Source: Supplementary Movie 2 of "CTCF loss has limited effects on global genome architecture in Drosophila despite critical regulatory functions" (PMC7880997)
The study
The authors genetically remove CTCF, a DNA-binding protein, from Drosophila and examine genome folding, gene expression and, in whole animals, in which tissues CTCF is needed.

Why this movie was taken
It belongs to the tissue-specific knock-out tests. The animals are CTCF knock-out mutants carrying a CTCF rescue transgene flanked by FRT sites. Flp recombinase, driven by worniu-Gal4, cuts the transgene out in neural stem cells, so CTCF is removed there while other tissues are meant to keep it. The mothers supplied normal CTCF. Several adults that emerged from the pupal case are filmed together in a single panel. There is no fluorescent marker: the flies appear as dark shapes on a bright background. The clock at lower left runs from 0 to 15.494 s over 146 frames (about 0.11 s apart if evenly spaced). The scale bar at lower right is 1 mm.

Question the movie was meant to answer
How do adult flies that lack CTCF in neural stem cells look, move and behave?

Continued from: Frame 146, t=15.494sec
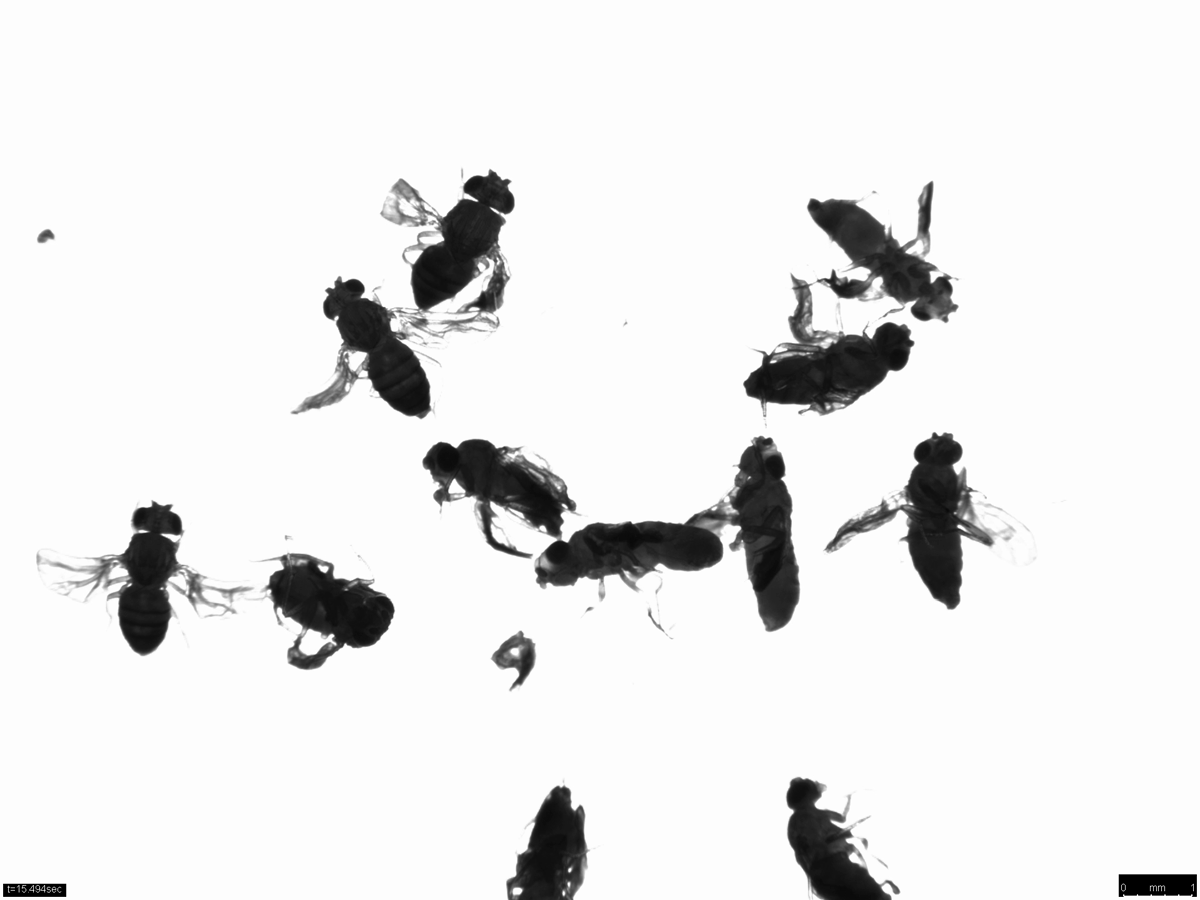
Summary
Neuroblasts build most of the fly's brain and ventral nerve cord. Removing CTCF from them should affect the neurons born after both the gene and the maternal protein are lost. In these twelve adults, body patterning and muscle force survive, but control of posture, walking and wing form looks poor. At 0 s, heads, eyes, legs and segmented abdomens are formed, most wings are crumpled and many flies are down. Between about 1.2 and 2.2 s one upright fly walks, reaching about 4 mm/s, so some leg circuits work. It then pauses and advances in short, slow bouts until about 12 s, and the far-left fly also walks in bouts, from about 4.5 to 8.6 s. Posture fails in both directions. Two flies that had their backs up tip onto their sides, near 1.7 s and 2.3 s. The central fly rolls nearly upright at about 3.5 s, possibly levered by its partner, and falls back near 4.9 s. After one pair is thrown apart at about 8.7 s, an isolated fly pivots for over six seconds without righting. No crumpled wing opens by 15.494 s.

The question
The movie answers this partly. The flies look complete apart from crumpled or twisted wings (0 s, unchanged at 15.494 s). They are not paralysed, since 1.172–2.240 s shows leg movement and true walking. However, walking is slow and intermittent, many flies stay on their sides or backs, and some barely move. Failed righting is clearest at 10.791–15.494 s in the isolated fly. No flight or organised social behaviour is visible; contacts look like entanglement. The companion movies support a neural cause. Flies lacking CTCF throughout also have crumpled wings and mostly stay in place, whereas flies given CTCF in neural stem cells stand on spread legs, many with open or partly open wings, and one covers about 5 mm in 0.4 s. Impaired neural control probably explains the defects, but these movies show no wild-type flies, anaesthesia history, age after emergence or readout of CTCF loss.

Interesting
Wing opening differs within single flies: the rightmost fly has one clear, open blade and one crumpled wing throughout. Bursicon circulates, so its absence alone would not readily explain this asymmetry; sticking, local damage or uneven haemolymph flow could contribute. Confidence is moderate. Film emergence, measure bursicon release and inject the hormone.

Upright flies mostly pause while several fallen flies thrash without righting. Walking initiation and righting may be weak, while leg motor neurons can still produce force. One possible route is Hox misexpression: CTCF mutants misexpress Abd-B in the larval nerve cord (PMC6116963), and the level of another Hox protein, Ubx, in leg motor neurons affects adult righting (PMC6710004). Confidence is low to moderate, because snagged wings add drag. Trim the wings, film single flies from the side and stain Hox proteins in the thoracic nerve cord.

The central fallen flies have long, paler abdomens, unlike the dark, banded upright flies. They may be recently emerged with incomplete tanning, or may share a bursicon defect with the unopened wings. Confidence is low. Viewing the belly side also changes contrast, but the central fly's partner already looks pale at 0 s with its back up. Age flies from emergence and compare cuticle tanning, wing opening and righting with controls.

